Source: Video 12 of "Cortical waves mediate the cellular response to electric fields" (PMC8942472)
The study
The authors make giant Dictyostelium discoideum cells by electrofusion, so that cortical waves of actin polymerization can be studied separately from whole-cell motion. They apply constant electric fields (EFs) to cells on flat or nanoridged surfaces.

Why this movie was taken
It follows F-actin at the dorsal side of a giant cell on a ridged surface, for comparison with the basal side touching the ridges. Greyscale is limE-RFP, a reporter of filamentous actin. The electrotaxis cells were aca-null (no cAMP signal relay) and starved about 2 h. Spinning-disk confocal, single panel; the dorsal plane is about 6 µm above the basal plane, so cells are seen in cross-section. One image every 10 s; the printed clock (min:s) runs from 00:10 to 63:20. Per the caption, a 20 V/cm EF starts at 10 min with the cathode on the left, and is reversed (cathode right) at 30 min. Printed labels give the field state; + and - mark anode and cathode. Scale bar 10 µm.

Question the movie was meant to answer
Where is dorsal F-actin activity before the EF, during it and after its reversal, and does its location or direction change, and how quickly?

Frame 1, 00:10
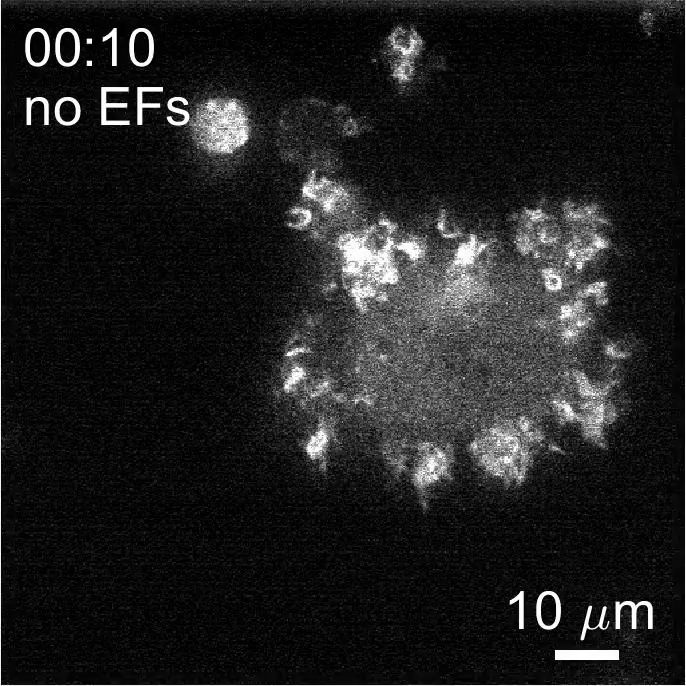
The giant cell, made by fusing many Dictyostelium amoebae, has so much cortex that many actin assemblies can run at once without having to move the whole cell. In such cells, an excitable Ras/PI3K signalling network is known to trigger local bursts of branched actin polymerization, which spread as waves and then die out behind a refractory zone. At the free dorsal surface these bursts can push out ruffles and macropinocytic cups, whereas the basal cortex is also guided by the ridges. The field will test whether an external electrical cue biases where dorsal bursts arise, and whether reversing it moves that bias. Single Dictyostelium cells usually migrate toward the cathode.

With no field, the cell is active at many sites and has no single front. LimE-RFP marks separate F-actin patches around most of its roughly 50 µm wide outline, including both the future cathode and anode sides, with an especially dense cluster at the upper left. The interior carries only a diffuse signal, probably mostly unbound cytosolic reporter. Arcs and rings about 3 µm across are probably ruffles and cups cut in cross-section; one frame cannot show whether they are advancing or closing. Smaller neighbours, probably unfused or less fused cells, lie nearby.

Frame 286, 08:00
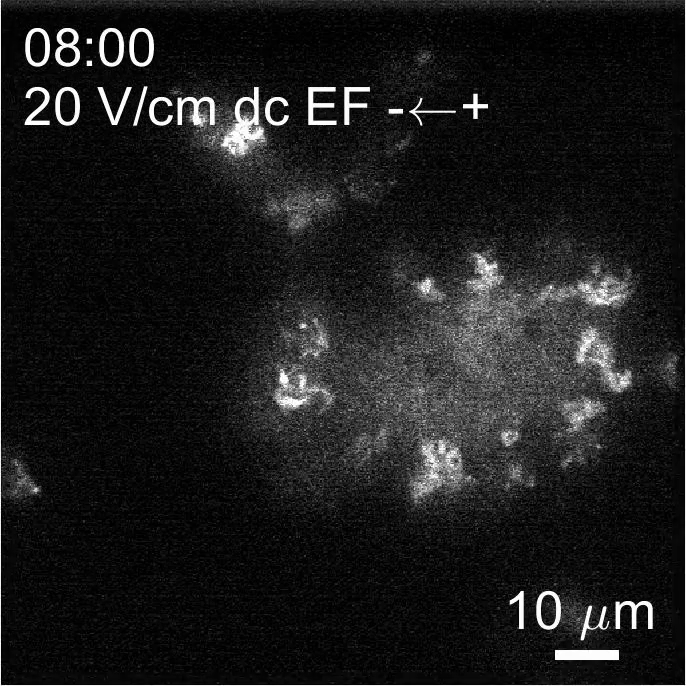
The cortex keeps firing and extinguishing actin bursts all round the cell, and the field has not yet given it a lasting front. Before the field, limE-RFP patches are replaced by differently shaped ones between views 80 s apart, on every side. This fits an excitable network with local refractory periods. The dense upper-left cluster has dispersed by 04:10, so it was a passing burst rather than a front.

The printed label shows the field on from 05:00, earlier than the caption's 10 min. Patches stay evenly shared between the cathode and anode halves for the next 3 min. At 06:30–06:50 the cathode-facing edge carries a broad, dense F-actin cluster, but by 08:00 only two patches remain there, while several persist toward the anode. The cluster may be an early response, but a spontaneous burst of similar size occurred without the field. Fewer patches overall at 08:00 could mean weaker dorsal activity, or less cortex in this plane, because the focus jumps at 05:10 and the dorsal cross-section shrinks. Redirecting dorsal bursts therefore probably takes more than about 3 min.

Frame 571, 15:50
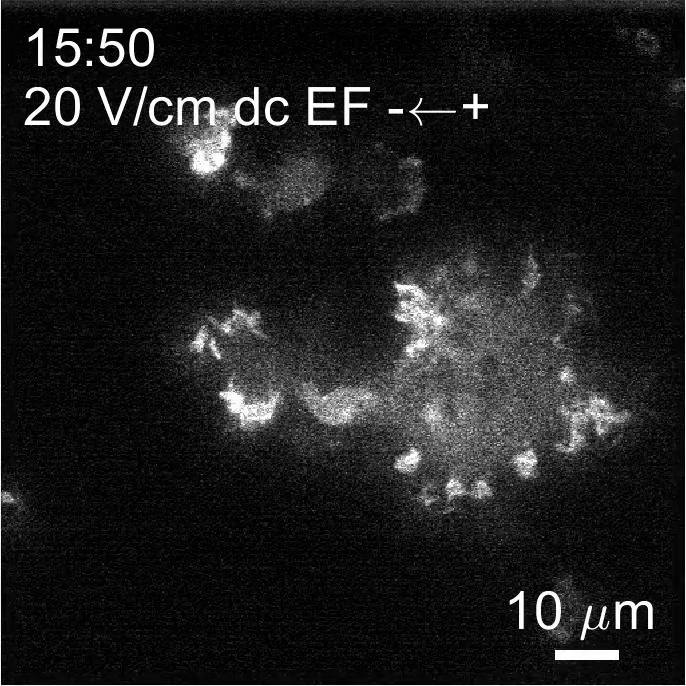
The giant cell is now sending a lobe toward the cathode while its anode side keeps firing, so it is being stretched rather than moved as a whole. F-actin clusters at the cathode-facing edge turn over but recur in every view, and that edge advances about 13 µm (under 2 µm/min) while the anode edge barely shifts. Repeated bursts in one place probably ratchet the membrane outward, so the field may favour re-excitation there without suppressing it elsewhere.

Patches line the whole outline again by 09:20–10:40, so the gaps at 08:00 were a fluctuation. Their total area, however, stays roughly a fifth below its level before the field, so dorsal activity is somewhat weaker or less of the cortex crosses this plane. By 15:50 the anode half looks patchier, but a strong cluster remains.

From 12:00 the cytoplasm behind the lobe narrows into a neck, which by 15:50 is a thin, limE-RFP-rich strip. This is only the raised part of a broad bridge: the companion basal movie shows the same cell with lobe and body joined by a sheet about 15 µm wide throughout. The lobe is therefore part of the giant cell, with the bridge too flat to reach the dorsal plane along most of its width.

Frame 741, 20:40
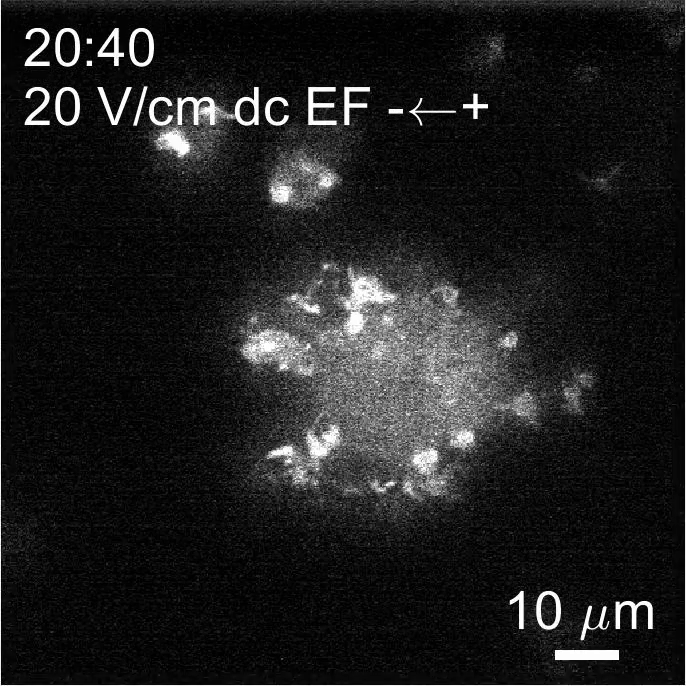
The giant cell is now behaving more like a single polarized unit: its body has moved toward the cathode and the lobe has been drawn back into the same outline. In this plane the neck becomes a separate, steadily bright limE-RFP island by 16:50–17:30, but the companion basal movie shows lobe and body still joined by a sheet 15 µm or more wide. The island lasts several minutes, so it is probably a raised fold of F-actin-rich cytoplasm rather than a burst. It merges with neighbouring patches into a broad band by 18:20, while the body shifts roughly 10 µm cathode-ward and the lobe tip retreats about 8 µm.

From 18:20 to 19:50, bursts recur in the cathode-facing half while the anode rim keeps only one or a few patches, so a lasting bias emerges about 13–15 min after field onset. It arises mainly by loss at the anode side: F-actin patch area in the anode third falls about threefold from its 13–15 min level, to some 25 µm², whereas the cathode third stays near 60–80 µm². Local inhibition of firing toward the anode, with myosin-driven retraction, could explain this, but neither is imaged. Several anode-side patches return by 20:40, so firing there is reduced rather than abolished.

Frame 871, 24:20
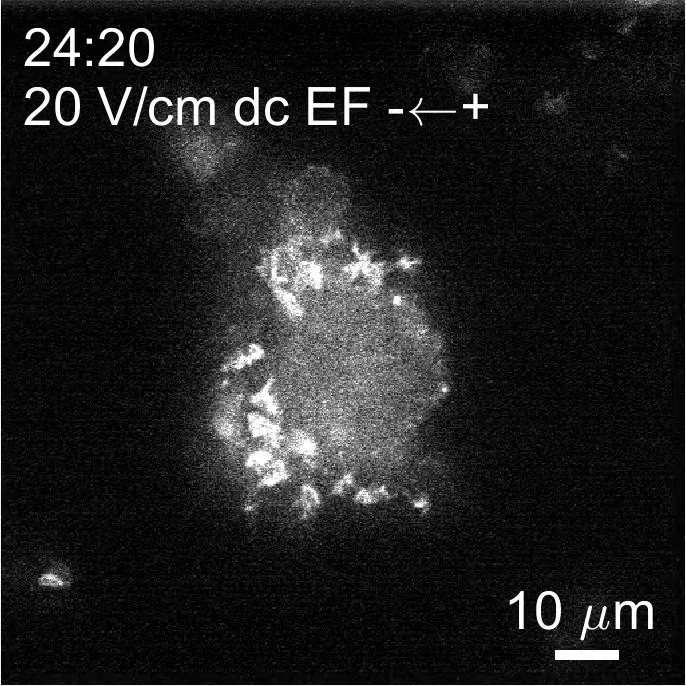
The giant cell now has a clear front and rear: its anode side retracts while dorsal actin bursts concentrate along the cathode-facing half. The anode-side patches seen at 20:40 dwindle to one or two by 22:30. By 24:20, about 19–20 min into the field, that rim is smooth with only faint limE-RFP and a few small spots.

The rear tip comes in by more than 20 µm, at 5–6 µm/min. The footprint in the companion basal movie retracts by the same distance, so the rear truly withdraws rather than dropping below this plane. Rear contraction or loss of adhesion probably drives this. The foremost cathode edge gains only about 5 µm, but the hollow between the two front flanks fills in by roughly 10 µm. The cell therefore shortens along the field and broadens across it, with one wide front.

The front remains excitable rather than fixed. Bursts favour its two flanks; one merges into an L-shaped band at 23:10, spreads into a mesh by 23:40, then breaks into patches. The field thus probably biases where bursts occur, without locking them in place.

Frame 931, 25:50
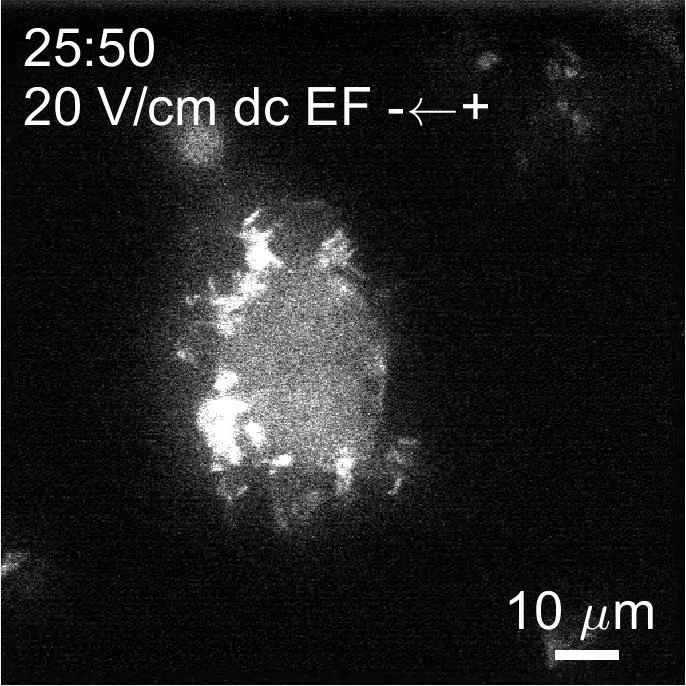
The giant cell is now moving as a polarized unit: its rear keeps retracting and both parts of the front advance. The anode-side edge comes in by about 9 µm in 90 s (roughly 6 µm/min), while its limE-RFP stays limited to a thin outline and a few small spots. That supports low branched-actin activity there, with contraction or de-adhesion probably doing the pulling. The cathode-facing edge gains about 3 µm along the lower flank and 5–8 µm along the rest, so the cell again shortens along the field.

At the front, separate patches on the lower flank merge by 25:10 into one dense F-actin mass, which persists to 25:50 while changing shape. Neighbouring bursts, ignited close together, probably merge here. On the upper flank, patches reorganize into a chain along the cathode-facing edge.

The bias is still incomplete: ring-like ruffles or cups flare at the lower anode corner around 24:50–25:10, then fade as the body draws away. They stand over a corner of the cell's own footprint in the companion basal movie, so they are trailing protrusions rather than a neighbouring cell.

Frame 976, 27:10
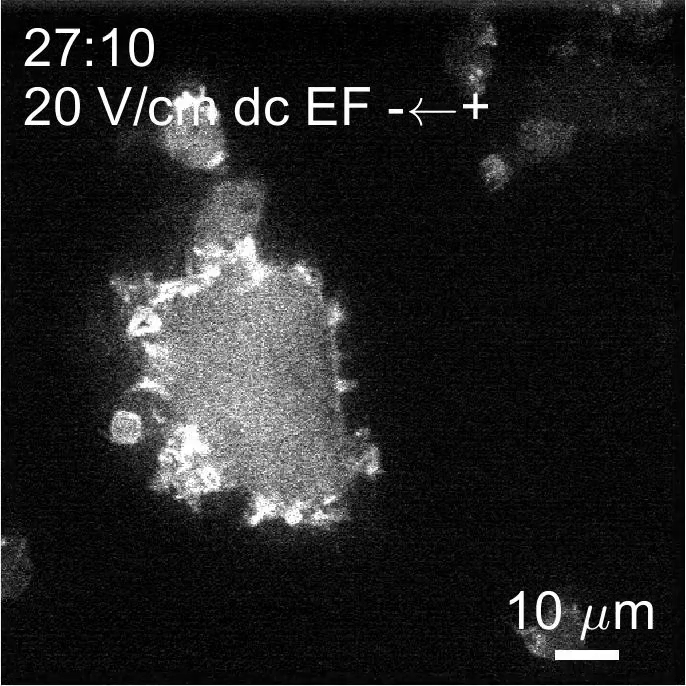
The giant cell is now translocating toward the cathode, with front advance and rear retraction at similar rates. The front gains roughly 8–10 µm along its length, while the anode edge comes in steadily by about 7 µm (5 µm/min), so the earlier shortening along the field has eased.

At the front, two dense F-actin masses last through 26:30, then break by 26:50 into branched ruffles and cup-like rings, some lying farther out. Burst, local extinction and re-ignition ahead would advance the membrane this way. A detached-looking spot ahead of the front becomes a 5 µm limE-RFP-rimmed disc; it lies above the cell's own basal footprint, which reaches farther forward, so it is probably a protrusion rising through this plane.

The rear keeps a thin limE-RFP line with short spikes, possibly retraction fibres. The lower anode corner is continuous with the body from 26:10, as expected of a trailing protrusion. An abrupt focus step at 26:00 brightens the cytoplasm and sharpens the outline, so the patches that appear along the sides at that moment need not be new bursts.

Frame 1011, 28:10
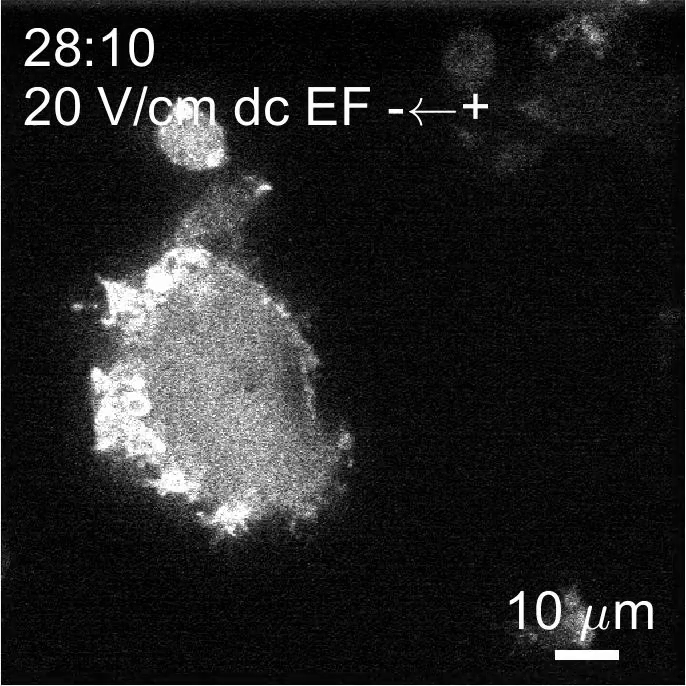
The giant cell is sharpening its polarity: dorsal F-actin is concentrating along the cathode-facing edge as the anode half quiets. The limE-RFP-rimmed disc ahead of the front becomes linked to the body by branched ruffles at 27:30, and by 28:00 a dense F-actin mass fills the space between, as expected if the disc was one of the cell's own protrusions. The cell probably advanced by filling in behind it, so the main edge there gains nearly 10 µm while the outermost tip gains only 2–3 µm. Small rings in the mass at 28:10 suggest ruffles or cups packed together.

Patches along the upper anode flank shrink into a thin, beaded limE-RFP line as that corner rounds off and retracts by up to about 11 µm; the mid-rear comes in about 4 µm. The lower anode corner contracts to a small bright spot by 27:40, then dims. Rear bursts are probably re-igniting less, with contraction or de-adhesion reeling in the membrane; the basal footprint draws in as well, so this is not only cortex leaving the plane.

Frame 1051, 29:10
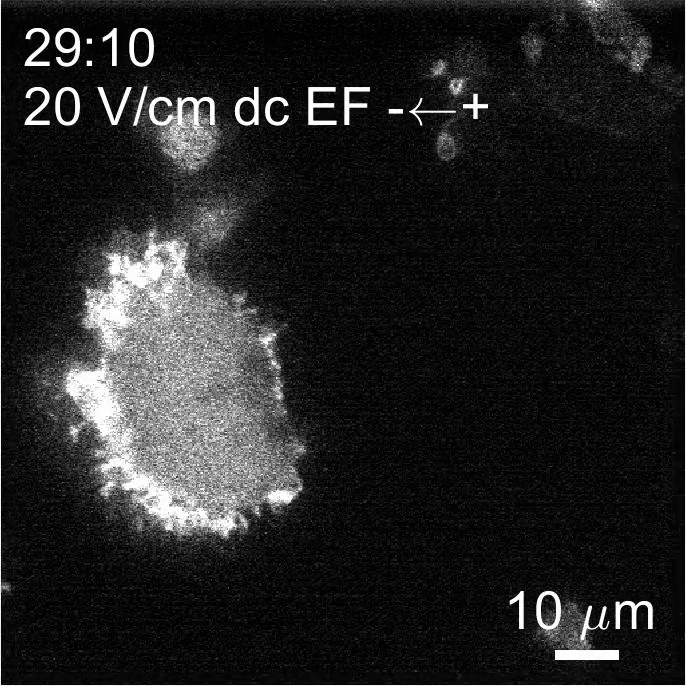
The giant cell remains strongly polarized toward the cathode, and its dorsal actin is reorganizing from separate clusters into a nearly continuous active front. The ring-filled mass on the lower front compacts into a narrow, dense limE-RFP band by 28:50. Patches along the lower flank join into a fringe of small ruffles and rings by 29:10. Neighbouring bursts probably spread or ignite close enough to merge, rather than one wave sweeping round the cell.

The cell travels at about 5 µm/min, with the rear slightly outpacing the front: the rear comes in 5–7 µm along its length, while the front gains 3–6 µm. That rear keeps a thin, beaded limE-RFP line, consistent with contraction or de-adhesion.

The lower anode corner, which I had described as dimming, brightens again from 28:50, so rear firing is reduced rather than abolished.

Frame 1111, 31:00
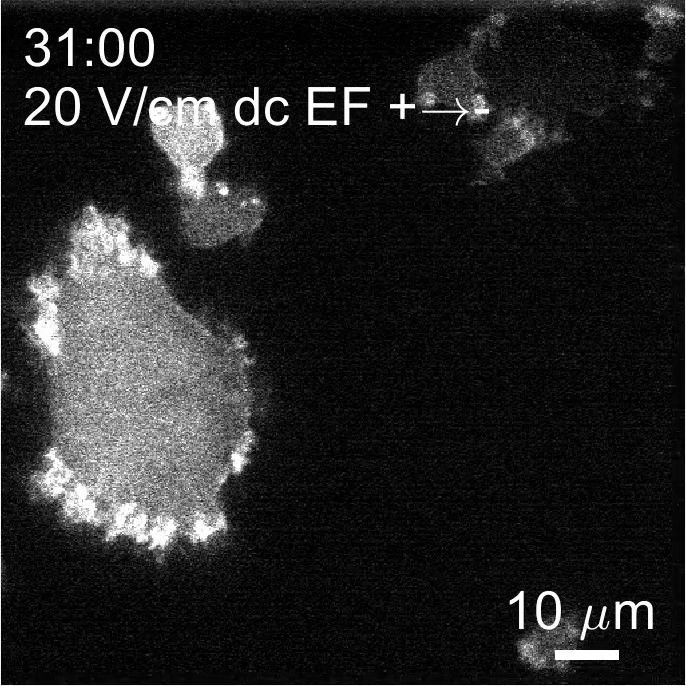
The giant cell keeps its old polarity through the first minute after field reversal, although its advance is slowing. The label flips at 30:00. The cell's centre still moves toward the old cathode at about 3.4 µm/min in that minute, against 4 µm/min just before. The old rear, now facing the cathode, comes in at about 5 µm/min before the flip but about 2 µm/min by 31:00. Both flanks of the old front push out by about 6 µm after 30:10, where limE-RFP clusters persist, while the stretch between them hardly moves.

The continuous front I described at 29:10 was short-lived: its middle band shrinks to a small cluster by 29:30–29:50, then to thin strands, and that edge is bare by 30:40. Because this began before reversal, it probably reflects burst extinction and refractoriness rather than a field response.

The new cathode side shows only a few patches, which partly continue the earlier lower-corner activity, so dorsal firing has not clearly relocated. Established signalling and cytoskeletal asymmetry probably outlast the cue. Small neighbours sharpen abruptly at 30:10, in this plane and the basal one, so a focus step may affect these comparisons.

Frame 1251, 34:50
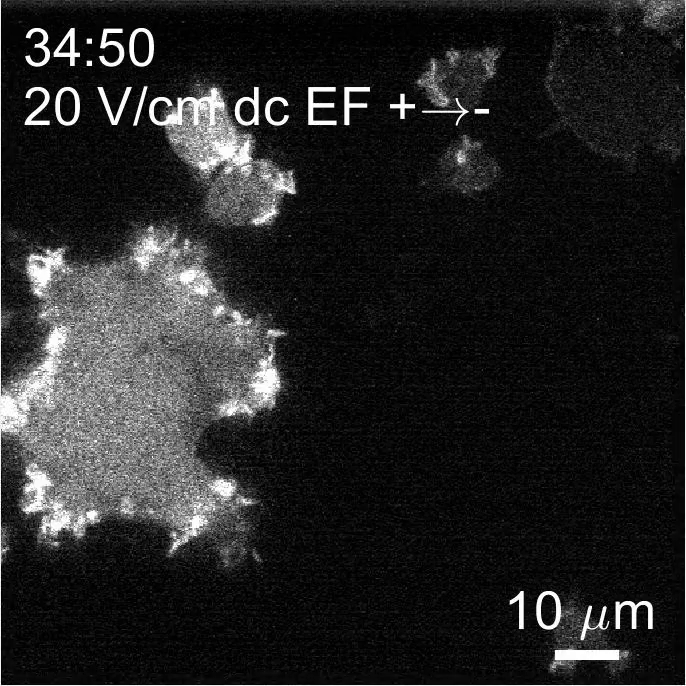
The giant cell is re-awakening its old rear without shutting down its old front, so field reversal first makes it bipolar. Its drift toward the old cathode stops at about 32:00–32:30. The rim now facing the cathode carries only small spots at 31:30. By 32:10, about 2 min after reversal, it fires a dense limE-RFP cluster, which becomes a spiky ruffle by 32:50. Patches then spread along the adjoining upper flank, and the edge extends about 5 µm. The lower corner also pushes cathode-ward, but the thin-rimmed cortex between them sinks inward by several micrometres, leaving a cleft. Cathode-side excitability has probably recovered locally, with contraction or de-adhesion persisting in the cleft. Small Dictyostelium cells with weak polarity also reverse by extending a new front toward the new cathode (PMC7500600).

The old front's bare middle is refilled by bursts spreading or re-igniting from its lower flank, and by 34:50 an F-actin-rich protrusion extends toward the anode, its end leaving the view. Residual polarity may sustain this, so the body has not turned. The nearest small neighbour drifts about 4 µm cathode-ward, but the F-actin on its leading side was already there before reversal, when that side faced the anode, so this need not be a response to the field.

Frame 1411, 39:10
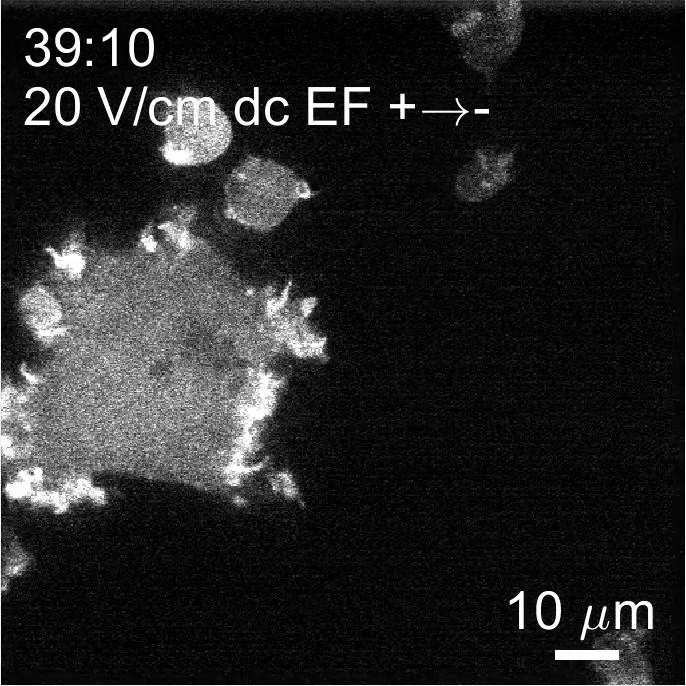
The giant cell is building a new front toward the new cathode, but its old front is still firing, so it has not fully turned. The once-quiet cleft is the key change: F-actin projections flank it at 36:20, patches line its body-side edge by 37:50, and by 38:30 they form a nearly continuous limE-RFP band about 15 µm long. The former cleft bottom is now roughly 10 µm farther out, and ruffles above it lead the cathode edge by about 7 µm. Neighbouring bursts probably overcame the retractile state there, giving an organized front about 8 min after reversal. This is new activation, whereas the bias 13–15 min after field onset came mainly from quieting of the anode side.

The lower flank becomes smooth and draws inward, while the upper flank's patches thin only by 39:10. Anode-side clusters persist undiminished, so suppression there lags activation; part of that side is outside the view. A roughly 6 µm rounded body beside them may be a cup, a pinching lobe or a small cell.

The small neighbours are mixed: one repeatedly protrudes cathode-ward, but the other has F-actin on its anode side at 39:10, so they show no common response to the reversed field.

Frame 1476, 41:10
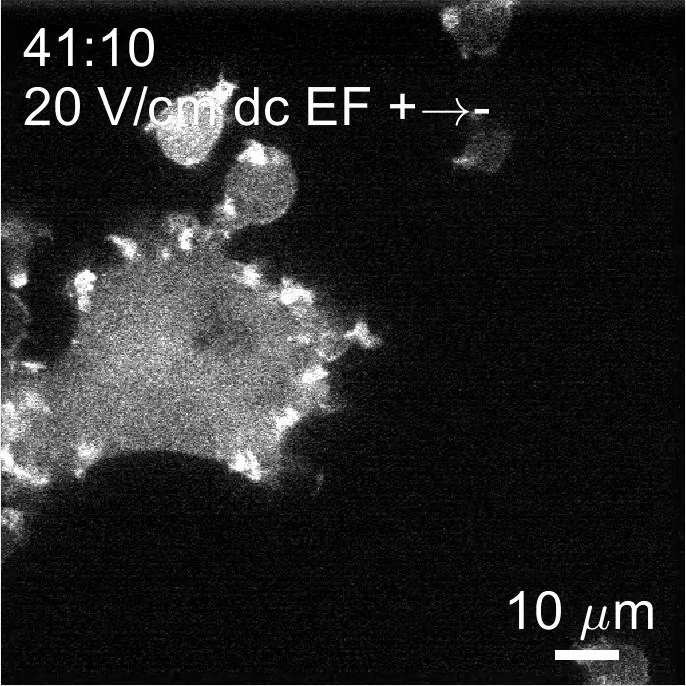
The giant cell is now clearly advancing toward the new cathode, about 10–11 min after reversal. Separate ruffles and the former cleft band merge by 39:50–40:10 into a dense, nearly continuous limE-RFP front. The front then breaks into meshes and, by 41:10, separate patches. Its leading tip gains about 8 µm, almost all after 39:50, so protrusion continues as the dense actin disperses. Neighbouring bursts probably pushed the membrane together before becoming locally refractory, while new patches on the upper flank broaden the active region.

The upper anode edge comes in by roughly 3 µm, and anode-side clusters become smaller and fewer. Suppression is therefore probably catching up, although some firing persists and part of the rear is outside the view. The smooth lower flank arches farther inward, consistent with contraction or loss of adhesion.

A clear gap opens between the body and the rounded object on its anode side, making a small separate cell more likely than a cup. The nearest neighbour shifts F-actin from side to side, showing no stable cathode bias.

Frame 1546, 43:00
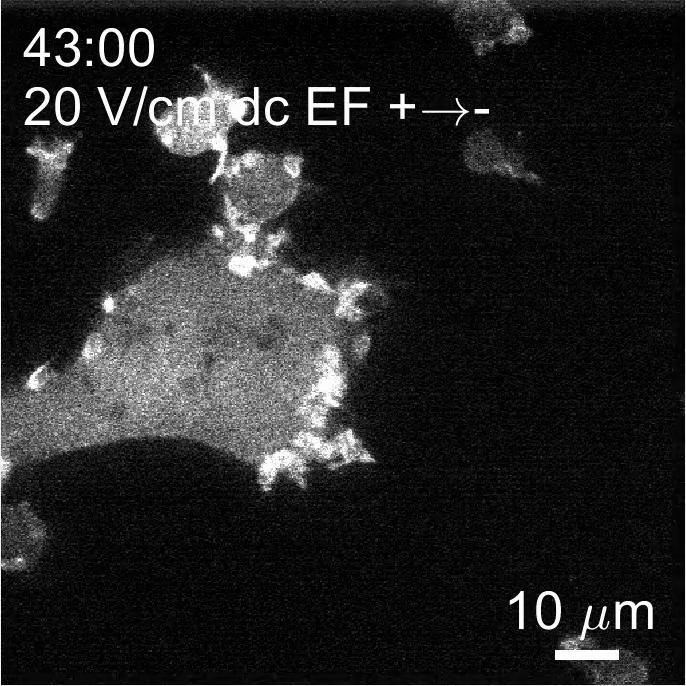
The giant cell is now polarized toward the new cathode, as dorsal F-actin concentrates along its front and its old front quiets. Scattered patches gather into two limE-RFP masses on the middle and lower front, nearly continuous by 43:00. The lower front pushes out more than 10 µm and fills the notch there, while the most advanced tip makes no net gain. Neighbouring bursts have probably re-ignited beside that tip, letting lagging cortex catch up and broaden the front.

The anode half loses its large clusters mostly by 42:10, keeps only a few small spots by 43:00, and narrows into a tail as its upper corner retracts by 5 µm or more. Its share of the visible F-actin patches falls to about a quarter, so rear suppression has largely caught up about 13 min after reversal, although the end of the tail lies outside the view.

The nearest neighbour extends an F-actin-rich protrusion toward the giant cell, and ruffles meet at the contact by 42:40. This probably reflects contact rather than the field; no fusion is visible.

